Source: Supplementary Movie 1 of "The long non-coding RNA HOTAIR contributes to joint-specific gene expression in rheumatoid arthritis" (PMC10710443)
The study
The authors compare synovium and synovial fibroblasts (the connective-tissue cells of the joint lining) from hand and knee joints of patients with arthritis. They test what HOTAIR does in these cells by reducing it with an antisense oligonucleotide (GapmeR).

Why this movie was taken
It is part of the functional tests, a scratch-type migration assay. Human synovial fibroblasts (knee cells, according to the silencing methods) were grown to a confluent layer in culture inserts, transfected, and left 24 h; the insert was then removed, leaving a cell-free gap. Left panel, "Gap CTRL": control GapmeR. Right panel, "Gap HOTAIR": GapmeR against HOTAIR. Cells appear dark on a white background; no fluorescent marker is mentioned. Widefield time-lapse, stated as one image every 30 min for 48 h; the file has only about 56 distinct frames, so the exact span shown is unsure. No clock or scale bar is visible.

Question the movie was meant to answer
Does lowering HOTAIR affect how synovial fibroblasts migrate into an open gap?

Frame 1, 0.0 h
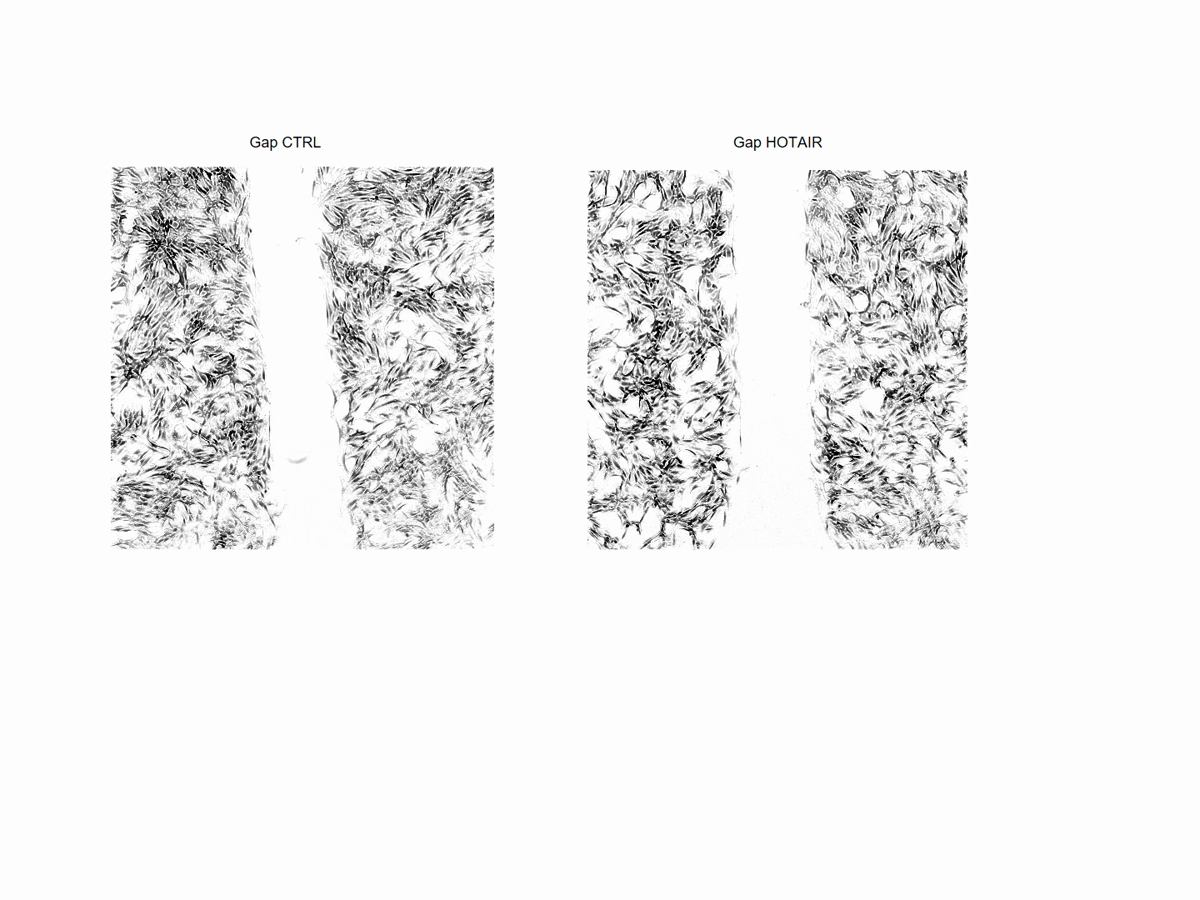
Synovial fibroblasts build and remodel the joint lining, and in arthritis they can become invasive. They generally move as loosely connected mesenchymal cells: actin polymerisation pushes out a leading lamella, integrins grip the substrate, and myosin contraction pulls in the rear. Contact with neighbours restrains protrusion, so lifting the insert gives border cells a free side toward which they can polarise, with little of the injury a scratch would cause.

HOTAIR is transcribed from the HOXC locus and marks positional identity: synovial fibroblasts express it in lower-limb joints such as the knee and repress it in upper-limb joints such as the hand (PMC5376654). It has been linked to chromatin repression through PRC2, though its mechanism is debated. The GapmeR directs RNase H to cut the transcript, so the assay asks whether knee cells with less HOTAIR migrate differently.

At this moment migration has barely begun. In both conditions spindle-shaped cells form locally aligned swirls on either side of an almost cell-free strip, and many control border cells still lie along the edge rather than pointing into it. The two layers are nearly matched, each covering close to 90% of its area and holding a similar total area of holes, but the HOTAIR-silenced gap is about 15% wider on average. Any later comparison therefore has to allow for gap width, and also for proliferation or cell loss, since crowding influences closure.

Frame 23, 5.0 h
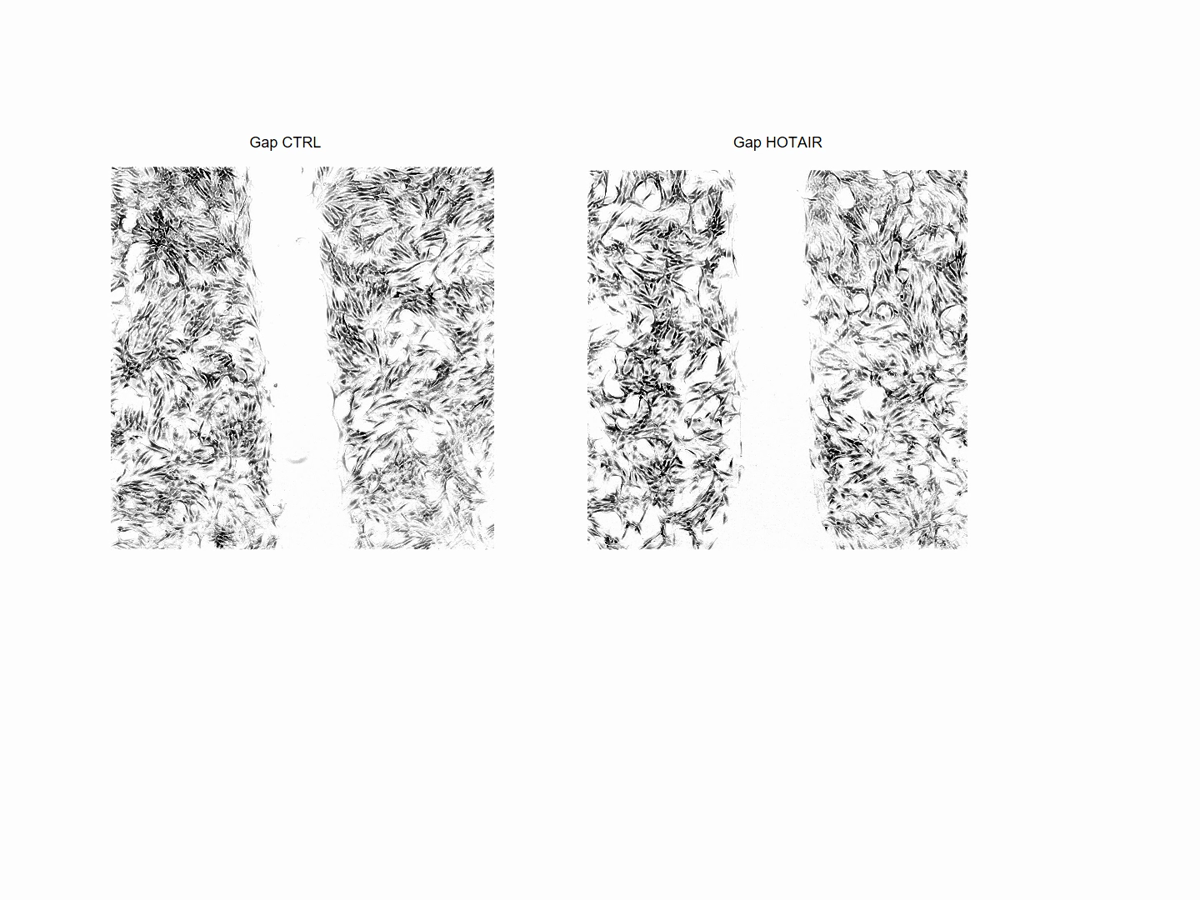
The fibroblasts are moving, but not yet into the gap. Within both layers, cells shift and re-form their local streams, and the small internal holes change outline, while over 5 h the borders advance little, if at all, in either condition. The motility machinery is therefore working in control and HOTAIR-silenced cells alike; what is missing is a shared direction.

Many border cells still lie along the edge, and in the control one stretch of border bows around a small opening as a thin, taut-looking arc. A spindle cell in this position probably has to build a new lamella on its free side, form adhesions there and turn its long axis before it can leave, and tension along elongated neighbours may hold it back. In other gap assays, such a lag of hours before fibroblasts advance is common.

No HOTAIR effect on closure can be read yet, and the wider starting gap in the silenced culture persists.

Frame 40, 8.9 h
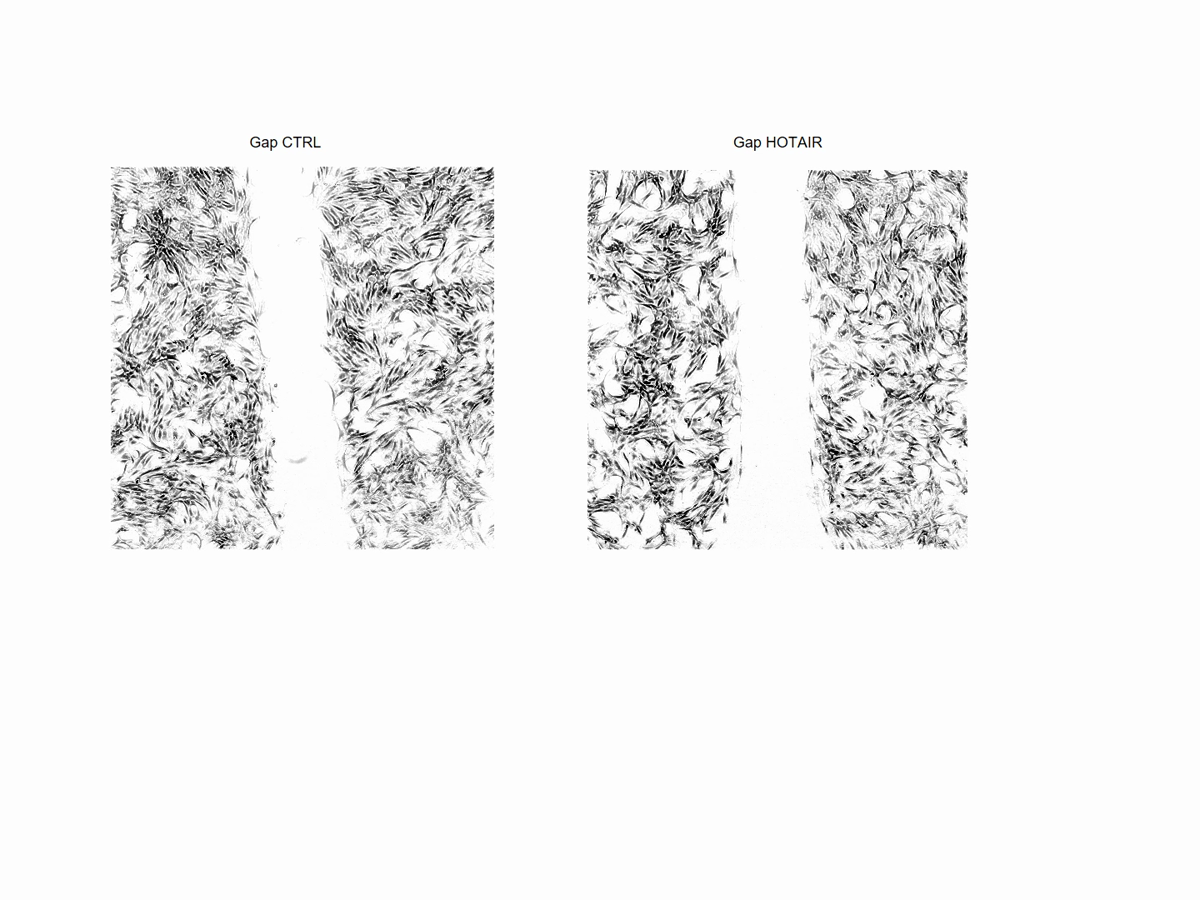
The fibroblasts still hold their borders almost where they were, so by about 9 h neither condition has begun collective closure. A few control border cells now push tapered tips slightly into the gap, while an elongated cell near the lower edge lies mostly along it. These look like single-cell probes, with no file of neighbours following. The thin arc around the small opening also persists, which fits border cells staying anchored to their neighbours, though tension itself cannot be seen.

Behind the edge, cells shift locally, yet the larger pattern lasts: a star-like cluster in the control layer and the aligned streams remain recognisable. Crowded spindle cells probably keep steering one another along shared axes, so their movement adds little net displacement toward the gap.

The HOTAIR-silenced cells also shift around their open holes, and their border cells remain largely edge-parallel. With both fronts nearly stationary, the slight control probing is too little to assign a knockdown effect.

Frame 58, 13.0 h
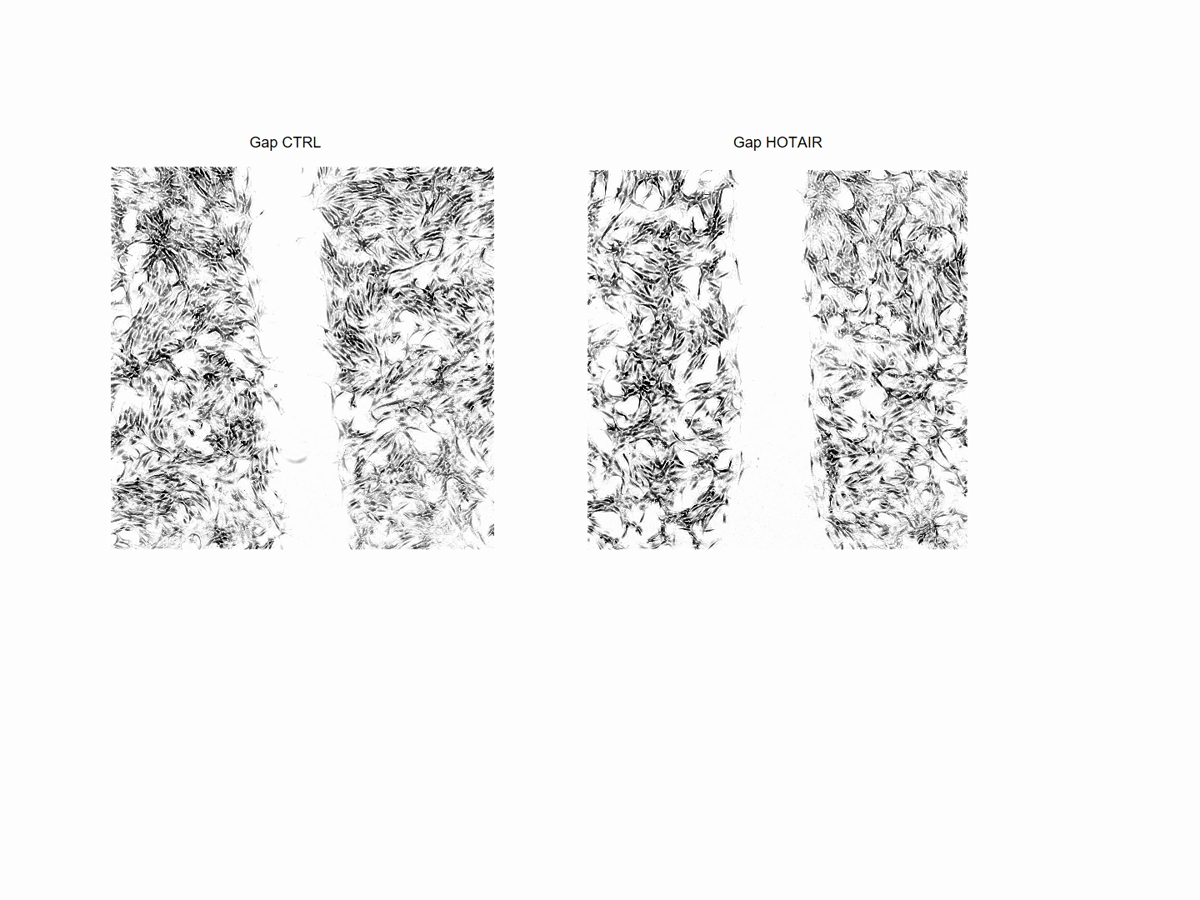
The fibroblasts are still circulating within their layers more than invading, but border cells in both cultures now reach toward the gap. In the control, a slender strand partway down one border lengthens outward at a slant, and tapered ends multiply near it. In the HOTAIR-silenced culture, a spindle cell partway along one border has turned its tapered end into the open space. The protrusive response to a free side is therefore not peculiar to the control. Cells and their processes still occupy only about 5-6% of either gap, and no dense group advances.

So slow a start, over about 13 h on an uncertain time scale, only partly fits my earlier idea that border cells mainly need time to repolarise. Outward protrusion may also be balanced by attachment to neighbours and matrix, or the culture may give little stimulus to migrate; the images cannot separate these. The control's thin border arc and star-like cluster both persist, so the layer's architecture outlasts the small shifts of its cells.

In the silenced culture, cells also rearrange around lasting holes, and many along the lower border still lie parallel to the edge. Knockdown has stopped neither local movement nor probing, so no difference can be assigned to HOTAIR.

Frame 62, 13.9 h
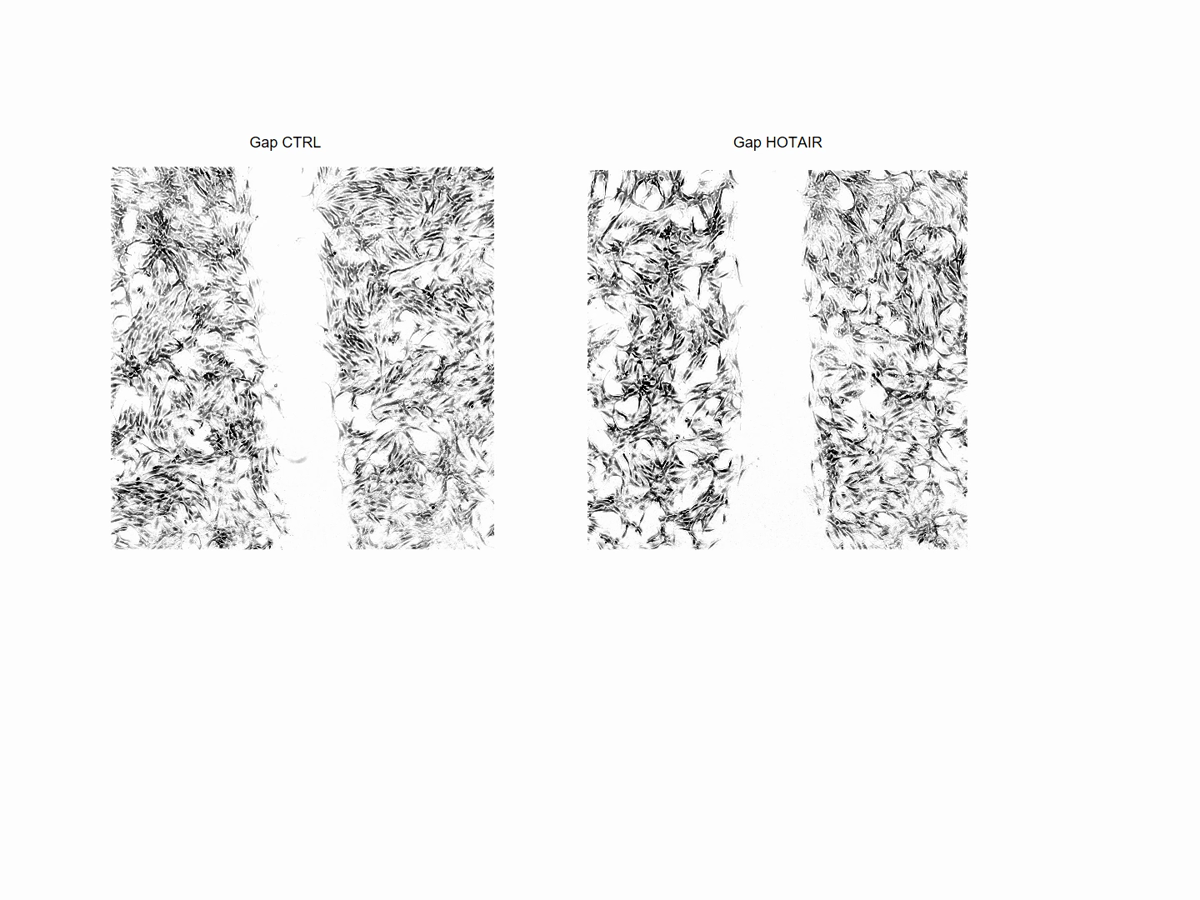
The fibroblasts keep their fronts in place over this short interval, and neither the control nor the HOTAIR-silenced layer gains clear ground. In other cultures, fibroblasts typically move some tens of micrometres per hour, less than a cell length or so, so one such step adds little evidence about whether the fronts are stalled.

What it does show is how stable the layer's organisation is. Individual control cells shift slightly, yet the star-like cluster, the long strand deep in the layer and the thin arc at the border all remain. Persistent contacts and adhesion to matrix probably hold these arrangements while cells slide locally, although neither can be seen here. The silenced cells likewise keep their open holes and mostly edge-parallel borders. Slight changes in cell darkness could be focus or contrast, so they do not show altered density, and no knockdown effect on closure has emerged.

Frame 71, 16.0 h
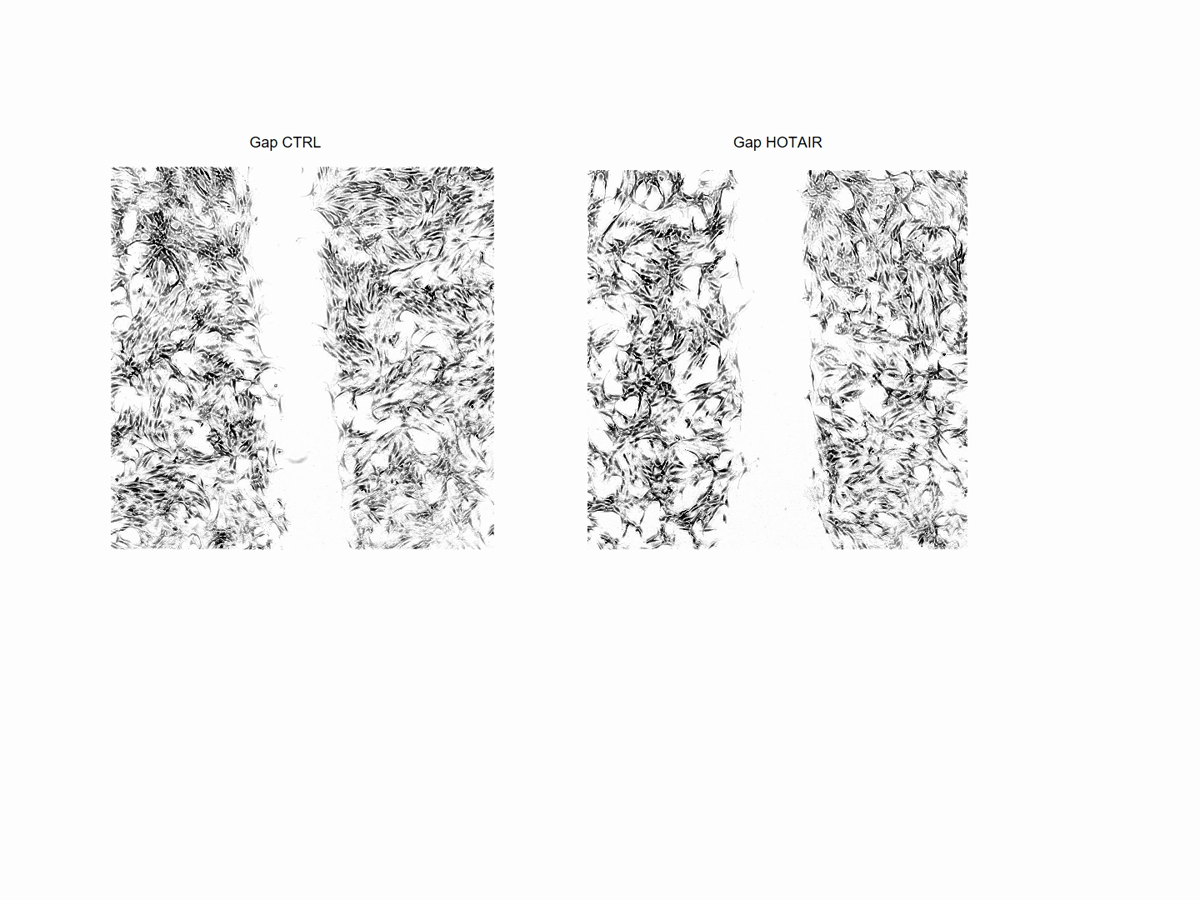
Control fibroblasts now reach into the gap in places as linked cells, while HOTAIR-silenced cells probe it singly. Partway down one control border, two slender cells lie nearly end to end, the rear one joined to the layer and the front one bending along the edge. Contact guidance along a leading cell could produce such a pair, though it is not seen acting, and no stream follows. In the silenced culture, the cell already angled into open space extends its tapered end a little farther, and a few shorter tips project from the facing border. Knockdown has not removed the ability to protrude toward free substrate.

Inside both layers, cells slide and turn enough to redraw the edges of many holes, while the control's star-like cluster and aligned streams survive. Near the lower control border, the dense edge-parallel file has loosened, probably because individual cells are turning or slipping past one another rather than moving out together. Because the interval holds only two new images, changing by similar amounts, it shows steady rearrangement rather than a sudden start; the stability at 13.9 h rested on a single step.

Control cells and processes occupy about 8% of their gap, against 6% in the silenced culture, too small a lead to assign to HOTAIR.

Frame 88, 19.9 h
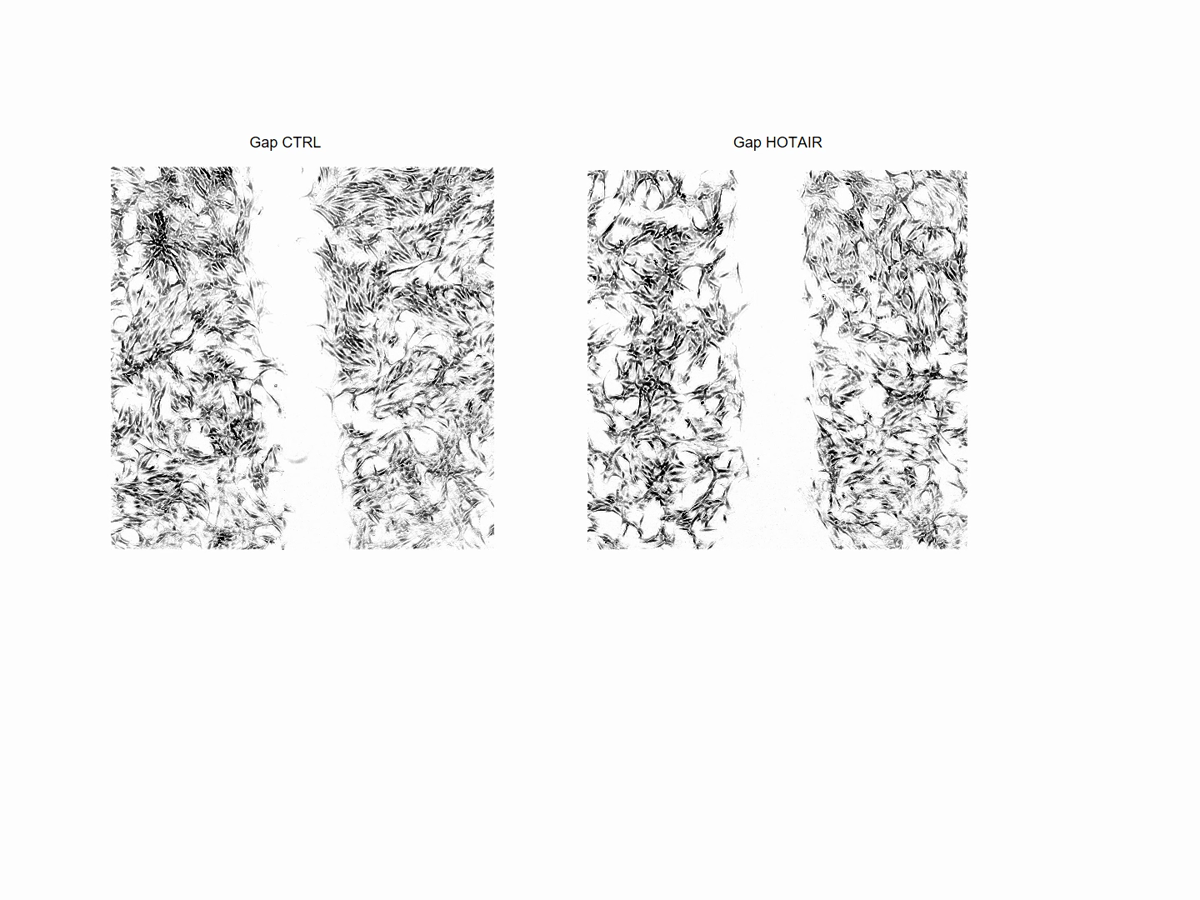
The fibroblasts are still rearranging more within their layers than moving across the gap, and probing has not become collective invasion. Along the middle of one control border, several slender cells now angle tapered ends into free space, a little more than at 16 h. The end-to-end control pair straightens into one slanted strand, still tethered to the layer by its rear, but no dense group fills in behind it. In the silenced culture, the cell that angled outward keeps its reach beside a few neighbours without gaining ground. Control cells now occupy about 10% of their gap against 7% in the silenced culture.

The clearest change is deep in the control layer. The star-like cluster becomes more compact, with cells arranged like spokes, while the curved strand below it shortens and breaks up. Cells probably crowd inward there, perhaps pulled by contraction; in other spindle-cell layers, cells can gather where aligned domains meet. Some of the darkening could be focus, but the new arrangement is not. I therefore overstated this cluster's fixity earlier: its site lasts while its cells reorganise. The small control lead does not yet establish a HOTAIR effect on closure.

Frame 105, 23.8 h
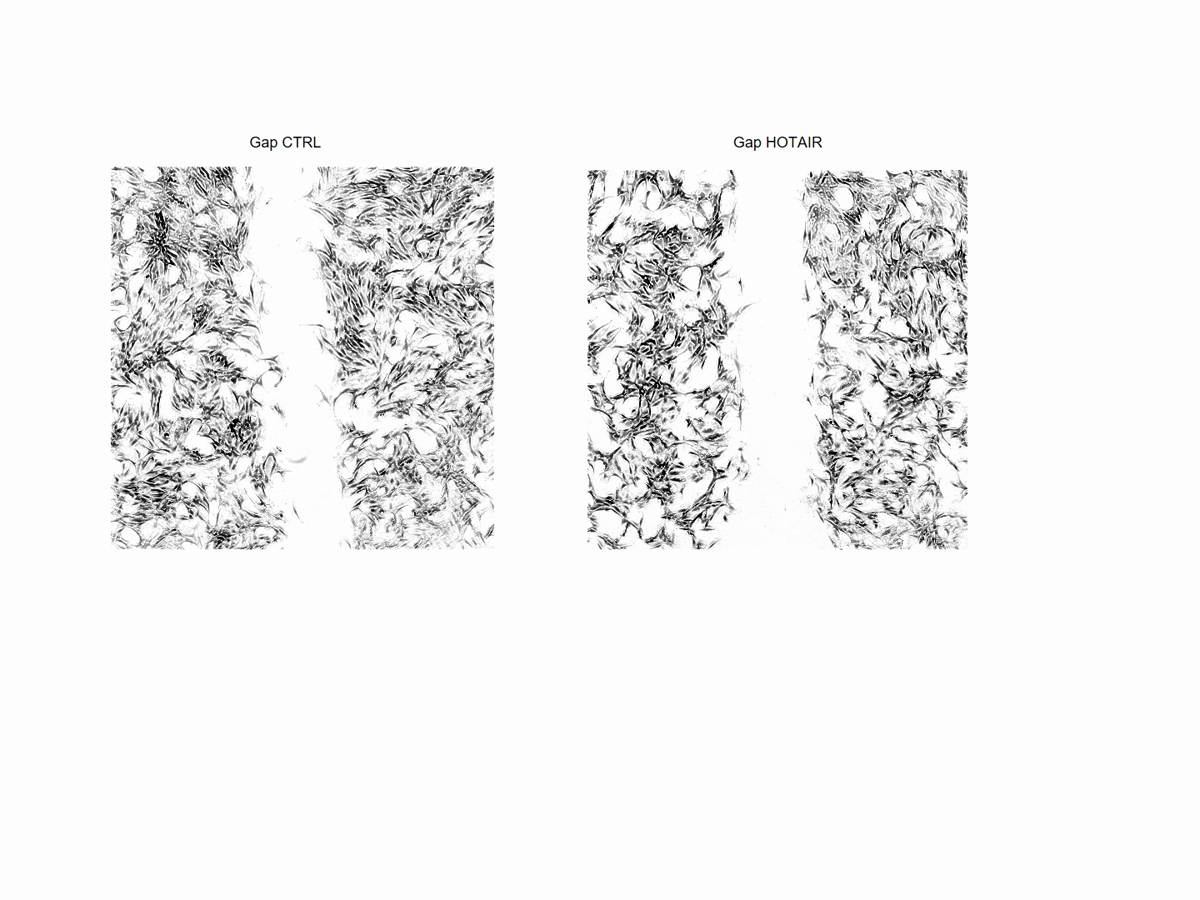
Control fibroblasts are now beginning to leave the layer in ones and twos rather than as a front. Partway down one border, the slanted strand that reached out earlier gives up its tether, and a spindle-shaped body, one cell or the two together, lies free in the gap. Farther down, a second slender cell works free step by step, with clear space behind it. On the facing border, a cell extends a longer, thin tip straight into the open space, and lower down a branched cell stands out from the old border arc. Some cells can thus loosen neighbour contacts and release their rears, which fits mesenchymal migration, but the gap stays open.

Behind the first of these borders, control cells pack into a tighter knot while the edge beside it stays sparse. Local crowding, perhaps helped by contraction, may therefore draw cells inward as others venture out, limiting net advance.

HOTAIR-silenced cells also regroup, with one strand beside an upper hole breaking up, and the angled cell's process lengthens by a small fraction of a cell length without its body following. None clearly breaks free. Control cells occupy about 12% of their gap against 7%, but in one culture each this cannot establish a knockdown effect.

